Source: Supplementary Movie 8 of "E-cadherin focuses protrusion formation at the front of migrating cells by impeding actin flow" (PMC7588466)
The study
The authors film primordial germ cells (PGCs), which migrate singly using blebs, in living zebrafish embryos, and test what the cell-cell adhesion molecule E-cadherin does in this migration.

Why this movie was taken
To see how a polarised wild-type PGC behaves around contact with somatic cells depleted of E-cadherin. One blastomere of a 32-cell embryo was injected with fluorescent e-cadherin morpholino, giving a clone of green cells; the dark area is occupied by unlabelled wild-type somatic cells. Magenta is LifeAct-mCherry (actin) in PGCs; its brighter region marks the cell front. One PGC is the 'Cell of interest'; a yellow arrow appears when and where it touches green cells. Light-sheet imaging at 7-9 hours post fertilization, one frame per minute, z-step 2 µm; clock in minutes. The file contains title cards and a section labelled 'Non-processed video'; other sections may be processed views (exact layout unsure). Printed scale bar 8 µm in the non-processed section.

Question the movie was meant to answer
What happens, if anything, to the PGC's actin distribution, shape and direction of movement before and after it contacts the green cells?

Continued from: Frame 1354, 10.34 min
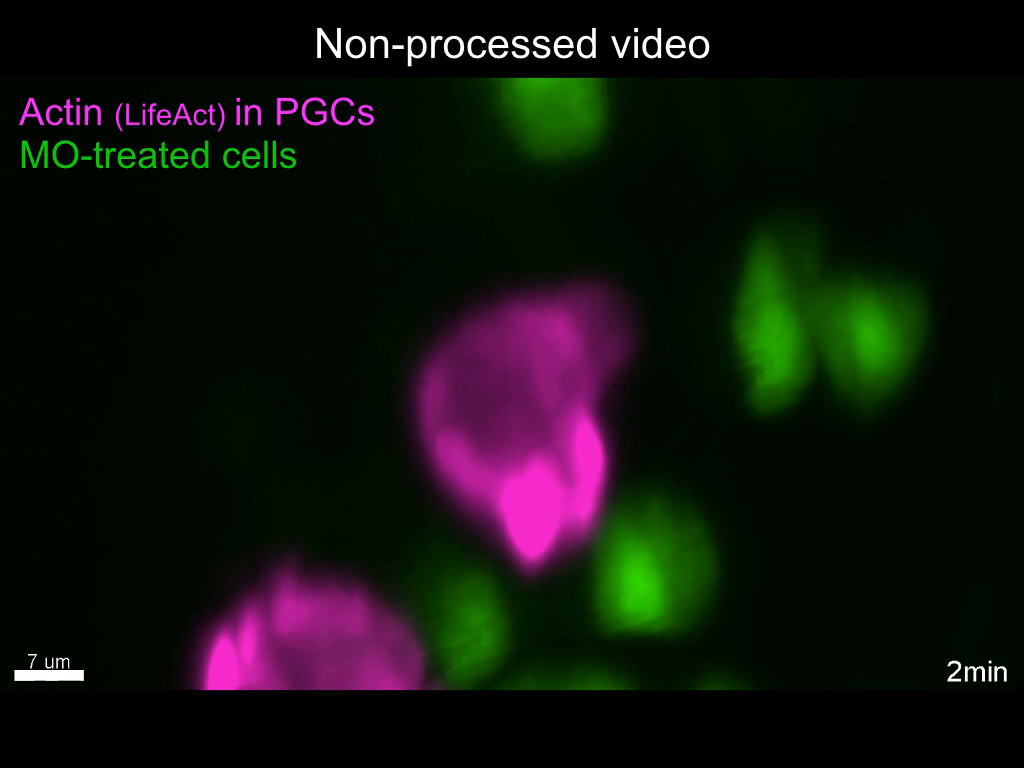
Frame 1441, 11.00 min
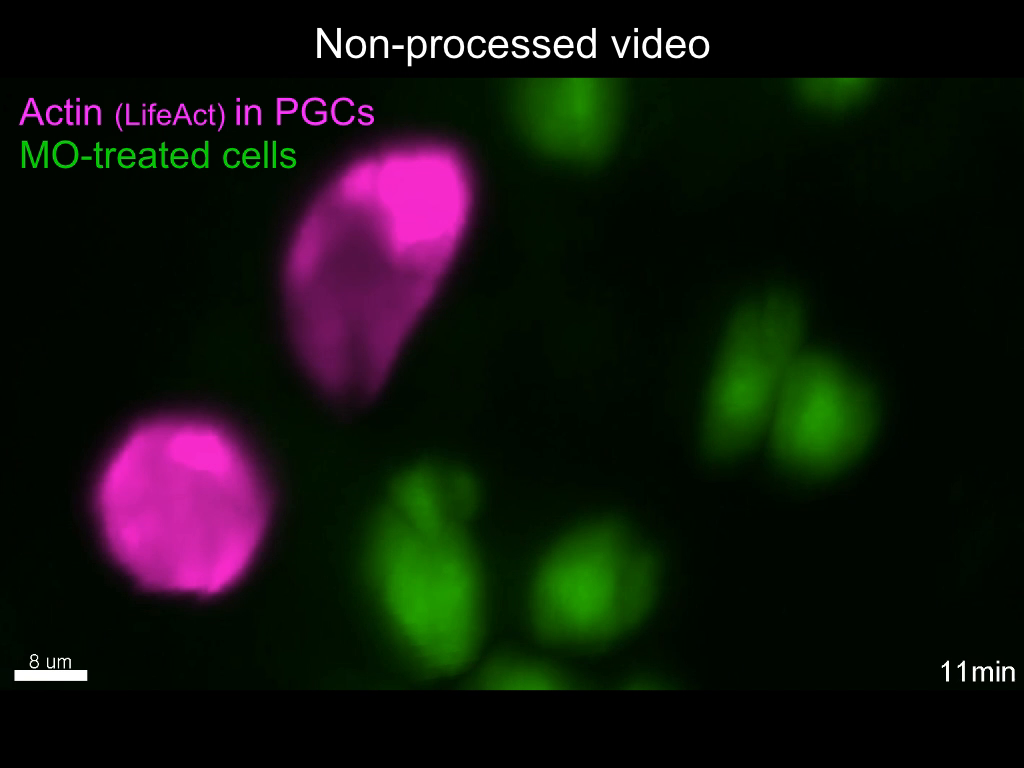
The unprocessed signal confirms that the PGC reverses polarity and migrates away, so the turn is not a rendering artefact. At 3 min the frontal actin mass breaks into a band ending at the second E-cadherin-depleted cell. By 4 min the PGC has rounded up and its actin lies on the opposite side, while a dim edge still meets that cell. Dim, bleb-like lobes form on two sides at 6-7 min before the cell elongates, builds a cap at its new front by 8 min and detaches at 9 min. The cap disperses during the retreat and is about 10 µm wide again at 11 min, with a tapering rear.

The second depleted cell, rather than the first, is the lasting neighbour: the PGC is already about 4 µm from the first by 5 min but stays against the second from 3 to 8 min. Meanwhile the second cell's signal roughly doubles in area, perhaps as another depleted cell rises into view, and a small lobe appears beside it at 9 min.

A proposed cause is that cortex facing a depleted cell lacks E-cadherin restraint, so its retrograde flow speeds up and strips actin from that side (PMC8260996). The dimming of the flank beside the first cell fits this, but flow is not measured, and a spontaneous tumble or poor traction would look similar. The neighbouring PGC also rounds up and brightens evenly after a gap of about 7 µm opens between it and this depleted cell at 4 min, so one reversal cannot prove causation.

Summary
Zebrafish PGCs migrate by building an actin-rich, bleb-forming front. E-cadherin is thought to give retrograde actin flow a grip on neighbouring cells and to restrain it, keeping the front narrow (PMC8260996). Here the PGC keeps its own E-cadherin, but some somatic neighbours are depleted of it.

On the movie's clock, the PGC starts polarised at 0 min. By 2 min its LifeAct cap has dispersed and re-formed, its rear has withdrawn, and its front lies beside two depleted cells. The long stretches held at 2 min only turn or enlarge the view. At 3 min the frontal actin mass breaks into a band ending at the second depleted cell, beside a broad, dim, bleb-like lobe. By 4 min the cell has rounded up and its actin lies on the side away from the clone. Dim lobes appear on two sides at 6-7 min, and by 8 min a cap marks a new front at the former rear. The cell separates at 9 min, and at 11 min it is elongated, with a strong cap and a tapering, dim rear about 8-9 µm from the clone. The second depleted cell enlarges as this happens, so the clone is also rearranging or rising into view.

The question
The movie answers the descriptive question clearly for this cell. Before contact, LifeAct marks a front moving toward the depleted cells. After contact, actin disperses, the cell rounds up, actin re-forms at the opposite end within about two minutes, and the cell elongates and leaves at about 4 µm per minute. The rendered frames between 6.74 and 7.79 min show this, and the raw frames from 10.37 to 11.00 min confirm it.

The cause is answered only partly. PGCs elsewhere are reported to change polarity and leave E-cadherin-depleted clones, and the proposed reason is faster retrograde flow that removes actin from the contacted side (PMC8260996). Here the flank beside the first depleted cell does lose actin at 3 min, but flow is not measured, and poor traction or a spontaneous tumble could look similar. The study's other examples differ: in Supplementary Movie 7 a PGC keeps its cap and moves along the depleted clone, while in Supplementary Movie 9 the cap fades without a lasting new one. Contact alone is therefore not enough. There is one reversal, no control-morpholino clone, no membrane label and only one frame per minute, so exact contact timing and E-cadherin dependence remain unproven.

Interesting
1. The PGC's actin cap disperses and re-forms during forward movement (0-2 min) and again during the retreat (9-11 min), while the cell keeps moving. Direction may therefore be remembered by something other than the cap, perhaps myosin, membrane-cortex linkers at the rear or chemokine signalling. I am fairly sure of the dispersal, less of the memory. Faster imaging of LifeAct with myosin and ezrin reporters would test it.

2. The new front forms by 8 min while the rear still meets the second depleted cell, so losing contact is not needed to repolarise. A depleted cell bordered the rear at 0 min without reversing the cell, and the retreating front heads back toward that same cell, so only contact at the front may matter and the cell is not simply escaping all depleted tissue. Confidence is moderate; membrane labels and single depleted cells placed at front or rear would test this.

3. The neighbouring PGC shifts its actin by 2 min although it already bordered the second depleted cell at 0 min. It loses that neighbour by 4 min and is round and evenly bright, without a clear front, at 10-11 min. This could be a response to depleted cells, a spontaneous tumble or pre-division rounding, since PGCs divide about three times on their way to the gonad (PMC8260996). Confidence in the cause is low; histone labelling and control clones would separate these.

